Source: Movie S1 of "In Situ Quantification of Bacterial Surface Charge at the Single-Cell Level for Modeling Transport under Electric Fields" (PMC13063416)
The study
The authors film Staphylococcus epidermidis, a round bacterium without flagella, in a thin water-filled channel between two parallel carbon electrodes (gap about 680 µm), and track single cells to work out an effective charge from their motion.

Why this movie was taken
It is the baseline recording with no field applied, made to check the platform before field experiments. The field-off state is taken from the caption and cannot be verified from the frames. Washed cells were put in deionized water (pH 5.8) and left 15 min to settle. Imaging is differential interference contrast (grey, no fluorescent marker), in one focal plane midway between the electrodes. The growth phase is not stated for this movie. Frames were typically taken every 200 ms for 10-30 s; the exact timing of this file is not given. There is a single panel with no scale bar or clock; the image may have been resized.

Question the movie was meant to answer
How do the cells move when no field is applied, and is there any preferred direction?

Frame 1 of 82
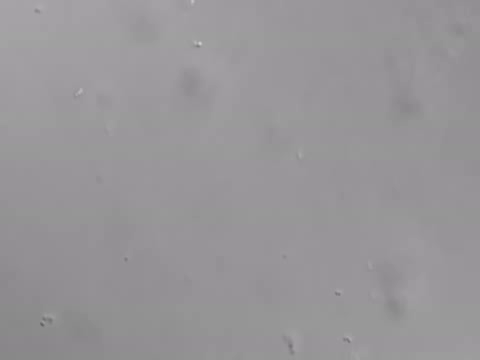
Staphylococcus epidermidis cells hang in deionized water, sparse enough that each can drift largely on its own. With no flagella they cannot swim, so water molecules striking them should set their motion: a coccus about 1 µm across is expected to wander roughly half a micrometre in 200 ms, with no preferred direction. Sinking, residual flow or convection would instead add a shared drift.

Their thick wall carries the charge the study is after. In staphylococci generally, teichoic acid phosphates and wall carboxyl groups are largely ionized near pH 5.8, and D-alanine amines offset them only partly (S. aureus cells that cannot add D-alanine are more negative [PMC12505958]), leaving a net negative surface. Water this low in salt screens that charge weakly. A field would pull on it; this reported field-off recording asks what the cells do without that pull.

At the start, the population is a mix of units: small dots that are probably single cocci, doublets, and at least one small cluster toward the lower left. Staphylococci divide in alternating planes and often stay joined, though sticking after washing could look the same. Several faint, softened units, such as the one below the upper-left doublet, probably lie above or below the focal plane, so the suspension still has depth after settling. The broad shadows could be clumps far from focus or fixed dirt. One frame cannot show motion or direction.

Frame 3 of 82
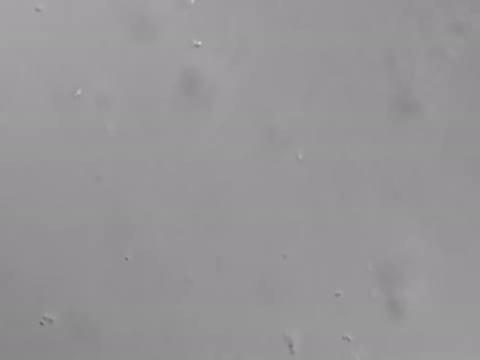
The cocci make only tiny steps, smaller than a cell, and the steps do not agree in direction. The upper-left doublet edges left and the pair near the lower edge edges upward, while the cell right of centre and another near the lower right edge slightly downward; the top doublet hardly moves. A shared flow would carry neighbours the same way, so this weakly favours independent thermal kicks, though the shifts are close to the limit of what can be resolved and two or three frames cannot rule out a slow drift.

The elongated doublet at upper left becomes more compact, with one lobe now dominating. It has probably tilted or moved slightly through the focal plane, since water collisions turn joined cells as well as displace them. The cluster and the out-of-focus shadows barely move: larger clumps diffuse more slowly, but blur would also hide small steps. The first two frames look nearly identical and may be a repeat, so step size cannot yet be turned into a diffusion rate.

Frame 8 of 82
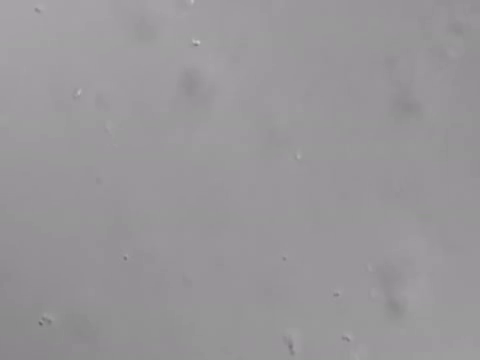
The cocci are still taking sub-cell steps, but a slight leftward bias now appears among them. The doublet near the top, the cell right of centre, a single coccus at lower left and a small pair at lower right all shift left by less than a cell width. Others do not follow: the upper-left doublet holds its place, and two faint dots move slightly downward. The large blurred clumps barely move, which argues against the whole image shifting.

My earlier reading of independent kicks now looks less secure. With so few cells, random steps can agree by chance, but a weak residual flow or convection is also possible, and it could differ with depth. Thermal displacement grows only as the square root of time whereas drift grows in proportion to it, so longer tracks should separate them.

The top doublet looks more compact, probably because it turned or tilted as thermal collisions rotated it.

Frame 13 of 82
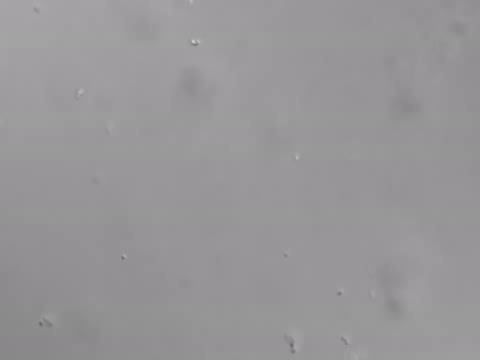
The cocci take one more sub-cell step, and it does not carry them in one direction. The top doublet, the cell right of centre and the lower-left coccus edge left again, but the upper-left doublet shifts slightly right. At lower right, one compact cell moves right and a nearby faint coccus moves up and right. Opposing steps among neighbours favour independent thermal kicks and weaken the shared leftward drift I suggested earlier, though one small step cannot exclude slow or depth-dependent flow.

Cells also seem to rotate: the top doublet's lobes separate more clearly again, and the lower-right pair changes its tilt. Such quick reversals suit water collisions turning joined cells, not division. Slight focal shifts could contribute.

The cells stay fixed until the last frame and then all shift together, so the file repeats images. This is probably just one camera interval, and the earlier leftward bias likely rested on a single step too.

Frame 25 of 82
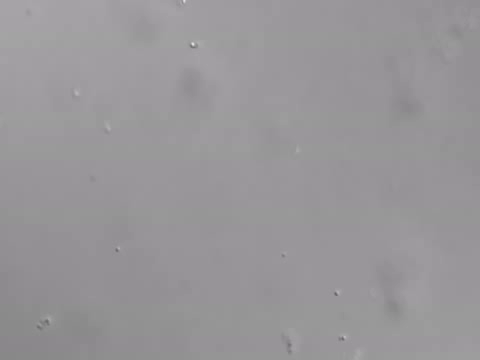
The cocci now move in a way that looks like random jostling on top of a weak shared drift. Most trackable cells end further left, and the unit at the upper edge and the dark one near the upper-left corner go more than a cell width that way. The cell right of centre instead climbs more than a cell width with almost no sideways shift, and the lower-left cluster ends slightly right, partly because it turns. Up-and-down motion is mixed, and several cells reverse it, as independent thermal kicks would produce. My last note therefore dismissed the leftward drift too readily: residual flow or convection is probable, and the recording alone cannot rule out a field.

Cells also wander in depth. A faint unit below the upper-left doublet sharpens and then softens, the cell right of centre dims, and a bright-looking neighbour at lower right sharpens briefly and then blurs again, probably by passing near focus. The lower-left cluster spreads into a looser, tilted row, consistent with rotation.

Several broad shadows have kept position and shape, so they may be fixed material rather than suspended clumps.

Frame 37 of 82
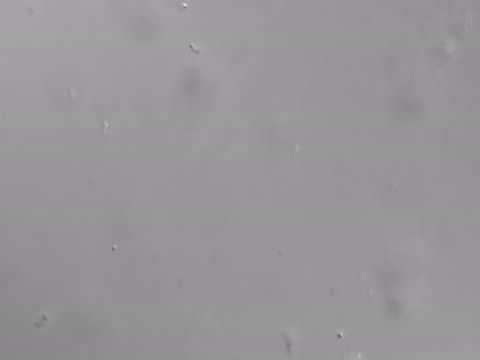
The cocci keep jostling, and most of them still slip left. The lower-left coccus, the small cluster and three cells toward the lower right go left and slightly up, and both upper-left units go left as well. The top doublet instead moves down with no sideways shift, the unit at the upper edge edges right, and the cell right of centre goes left and then mostly returns. A weak flow need not vary from place to place to give this, because thermal kicks as large as the drift would stall or reverse some units over so few fresh images. The broad shadows stay put.

Joined cells keep turning: the top doublet opens from a compact spot into a tilted rod, and the lower-right pair becomes compact, probably by tipping end-on. The unit below the upper-left doublet lengthens into two lobes and swings more upright, so it is probably a doublet too.

Focus changes are mixed. The sharp dark-looking cell at lower right fades, the bright clumps at the lower and upper-right edges sharpen, and the top doublet turns from bright-looking to dark-looking, as if crossing the focal plane. The upper-left doublet blurs. Individual wandering in depth probably contributes, with slow sinking or focus drift possible.

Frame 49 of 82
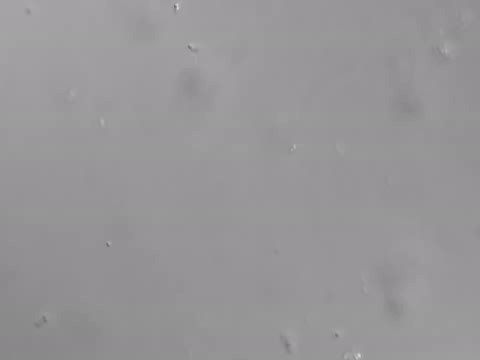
The cocci again show thermal jostling with a shared leftward bias across both halves of the field. The unit at the upper edge, the lower of the two upper-left units, the lower-left coccus and most cells toward the right all end further left, while the fixed shadows stay put. The lower-left coccus and the unit right of centre first drop and then rise, as random kicks would make them do. Shifts range from well over a cell width at the upper edge to almost none in the lower-left cluster, so weak flow or convection is probable, though not proven. If uncorrected, such drift would bias charge estimates.

The unit right of centre sharpens into two lobes, so it is probably a doublet rather than the single cell I assumed. A bright-looking clump at upper right sharpens and a bright, faint neighbour of the central unit appears, while dark-looking cells at lower right fade. Bright-looking and dark-looking cells probably lie on opposite sides of focus, so one shared depth shift would sharpen the first and blur the second, and individual wandering is not needed to explain the contrast between them. The upper-left doublet stays blurred, however, so some wandering probably remains. The top doublet also turns flatter.

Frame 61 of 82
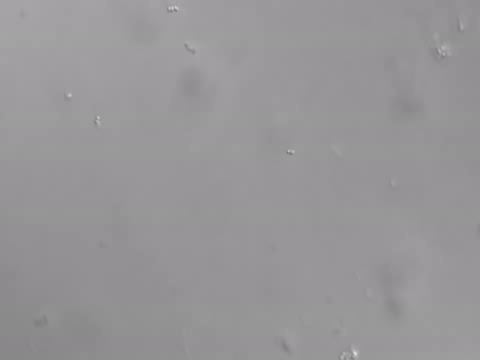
The cocci drift left again while thermal kicks scatter their vertical paths. Nearly all trackable units end further left, by up to about one and a half cell widths. The lower of the two upper-left units rises, however, while the doublet right of centre drops by about a cell width, and the faint coccus farther right moves right and down against the drift. Weak residual flow or convection plus Brownian motion remains the best reading.

The focus changes are clearly sorted. Bright-looking units across the top and right sharpen, and the upper-left doublet returns from a blur as one compact spot, probably turned end-on. Dark-looking units, including the lower-left coccus and cluster and the top doublet, fade. Those groups probably lie on opposite sides of focus, so a shared depth shift fits better than individual wandering alone. Focus drift or vertical flow is a likelier cause than sinking, because Stokes' law gives a single coccus only about 0.05-0.1 µm per second. The fixed shadows are probably too defocused to respond.

The upper-edge unit turns from a compact spot into three lobes in a row, probably a short chain tipping into the focal plane; division would be far slower. The upper-right clump resolves into several cocci.

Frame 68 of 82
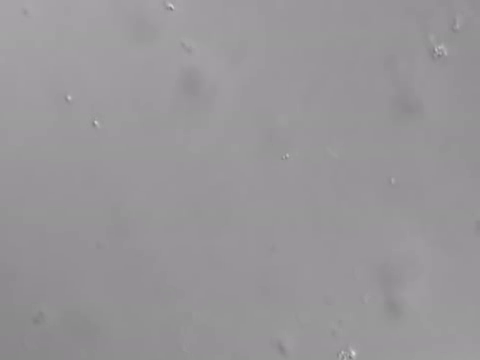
The cocci keep drifting left while thermal kicks scatter them around that drift. The large upper-right clump should diffuse least, so its small, level leftward step, well under a cell width, is probably the cleanest drift gauge here, and the clump at the lower edge slips left by a similar amount. Around them, the doublet right of centre goes about half as far again and drops by a cell width, the leftmost upper coccus-like spot, which is the upper-left doublet seen compact, only drops, and the single coccus farther right only rises. That spread fits Brownian motion on weak residual flow or convection.

Joined cells keep turning. The three-lobed unit at the upper edge shortens to two lobes and tilts, reversing its earlier opening. The lower of the two upper-left units closes to one compact spot, and the doublet right of centre swings from level to oblique.

The bright-looking clump and right-hand coccus sharpen, while the dark rod that was the top doublet softens, as a shared depth shift would do. The faint bright neighbour of the central doublet softens instead of sharpening, so individual wandering or tilting in depth probably contributes too.

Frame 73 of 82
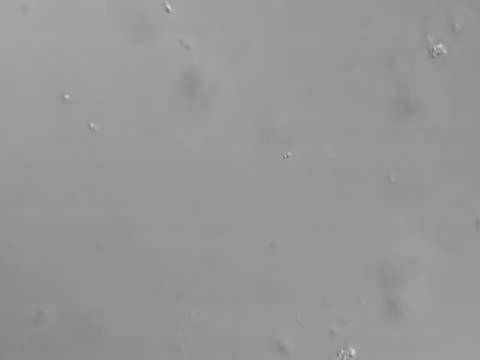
Thermal kicks are again scattering the cocci around a weak leftward drift, and this interval shows only one step: nothing moves until the end, so it is probably a single camera interval. The large upper-right clump slips left by only about a quarter of a cell width. The upper-edge unit and both upper-left units go two to three times as far, while the dark rod below the upper-edge unit shifts about as little as the clump. The hard-to-jostle clump still moves the same way as the smaller units, so weak residual flow or convection still fits, but one step is too short to compare their speeds. The doublet right of centre instead goes right and up, partly undoing its large leftward excursion, as a random walker could. The vertical steps remain mixed.

The upper-edge unit swings more upright, and the lower of the two upper-left units reopens to show a fainter second lobe, so its compact look was orientation or focus, not cell loss. The single coccus farther right, sharp a moment ago, fades, as does a cell beside the clump, while the clump stays crisp. This favours individual movement in depth over a common focus shift in this step.

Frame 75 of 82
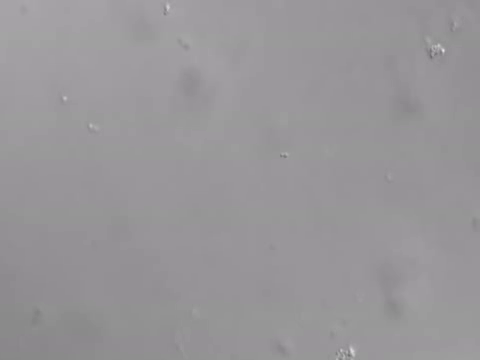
Weak drift carries the cocci left again in another single step, while thermal kicks scatter them around it. The two large clumps, one at upper right and one at the lower edge, slip left by similar small, level amounts despite being far apart. Neither should jostle much, so their agreement strengthens the case for a drift shared across much of the field. Residual flow or convection is likely; the broad shadows do not move with the cells, but they rule out stage movement only if they lie in the chamber rather than in the optics.

Smaller units scatter more. The doublet right of centre and the coccus farther right go at least twice as far left as the clumps, the leftmost upper unit also drops, and the lower of the two upper-left units hardly moves. A faint coccus near the lower edge goes slightly right and up as it sharpens.

The doublet right of centre also swings from oblique to nearly level. A turn of a few tens of degrees is plausible for a joined micrometre-sized pair in about 200 ms, so water collisions alone could cause it. The unit above the upper-right clump sharpens while a lower-right coccus fades, again suggesting individual wandering in depth.

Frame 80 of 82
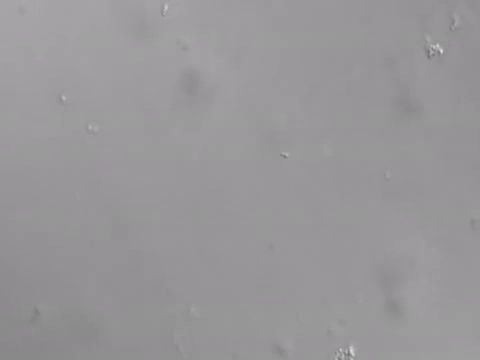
The cocci keep diffusing on a weak leftward drift, but the two large clumps no longer keep pace. The upper-right clump slips left by a step like its earlier ones, while the clump at the lower edge barely moves, which tempers last note's claim that their agreement showed a field-wide flow. Flow that varies across the channel, rotation of the clumps or residual thermal motion could explain the difference.

Most smaller units also end slightly left. The coccus farther right goes left and clearly up, the lower-left cluster mainly rises, and the doublet right of centre stays nearly in place while turning from level to oblique, partly reversing its last swing. The lower of the two upper-left units softens, and its left lobe stays brighter than its right, so the pair probably lies tilted through the focal plane. The unit above the upper-right clump sharpens into a longer shape as the dark rod near the upper edge fades, so cells still tilt or wander in depth.

For the baseline question, motion looks passive but not perfectly directionless: a slow leftward bias remains, probably flow or convection.

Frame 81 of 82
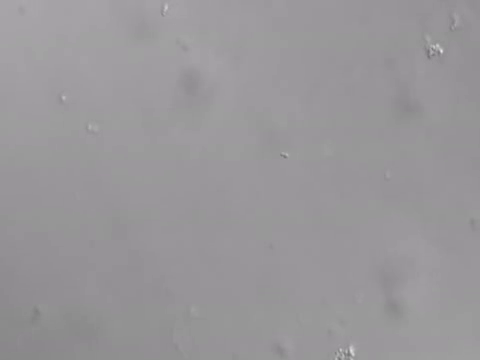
The cocci show no movement over this interval: single cells, doublets and both large clumps keep the same positions, tilts and focus. Free micrometre-sized cells in water cannot stop jostling, and a fresh 200 ms interval should displace the small ones by roughly half a micrometre. Attachment to a surface could hold some cells, but not all of them at once just after they had been moving and turning. This is therefore probably a repeated image, as earlier in the file, and says nothing new about diffusion or the leftward drift. Counting such repeats as real time would make the cells seem to diffuse and drift too slowly.

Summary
Staphylococcus epidermidis has no flagella, so water collisions move and turn it. The negative charge expected on its wall (known from staphylococci generally) needs a field before it can pull the cell.

The 82 frames hold only 21 distinct images. In frames 1-13, single cocci, doublets and clusters took small, mixed steps. By frame 25 a leftward bias appeared, and by frame 81 all 11 units followed from the start had moved left, most by two to four cell widths and the lower-left coccus by about seven. Vertical shifts were mixed. Doublets kept turning, and cells left or entered focus. The upper-left doublet blurred and returned as a compact spot. The upper-right clump sharpened between frames 49 and 73, while the lower-left coccus faded around frames 51-61. No division was seen.

Repeated images and the missing clock prevent a firm conversion to seconds. The fixed shadows could be dirt in the optics, so they do not exclude stage drift.

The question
The movie answers this partly. The cells move passively: once the mean drift is removed, the spread (variance) of their displacements grows roughly in proportion to the number of fresh images, as Brownian motion predicts, and joined cells turn back and forth. No unit makes a sustained run of its own.

Yet motion is not directionless. All 14 units measured, including both large clumps, drift left, on average by about a fifth of a cell width per fresh image, with no clear vertical bias. A random step along one axis is larger, about a third of a cell width, which is why single steps mislead and the drift shows only over several images (frames 1, 49, 73 and 81 show it best). Its source is probably residual flow, convection or stage movement. The movie cannot confirm that the field was off, and the electrode direction is not shown.

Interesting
1. The drift is sideways, whereas in the study's five companion recordings the cells drift mainly along the other image axis, at roughly 0.6 to 2.6 times this speed per image. If camera and electrodes were oriented alike, that argues against a leftover field and for flow or stage movement. It also means the baseline drift is comparable to the motion in those recordings and would need subtracting. The drift is fairly certain, its cause uncertain, and the shared orientation and image interval are assumptions. Neutral tracers, a surface-fixed reference and disconnected electrodes would test it.

2. Doublets and clumps hold together although weakly screened negative cells should repel each other. Daughter walls may be incompletely separated, or adhesins or matrix may bind them. Persistence is moderately certain, the cause a guess. Mild sonication, dispersin B or DNase should break up matrix-bound groups; autolysin mutants, which form large clusters in other work [PMC2837410], would show what failed separation looks like. Any charge estimate should treat these units separately from single cocci.

3. Dark-looking cells fade while many bright-looking ones sharpen, and the top doublet turns from bright to dark before blurring. That order suggests a shared depth shift on top of individual wandering. Focus drift or vertical flow is likelier than sinking, which should be very slow for single cocci, though clumps settle faster. Confidence is moderate. Repeated z-stacks with fixed beads would separate these.

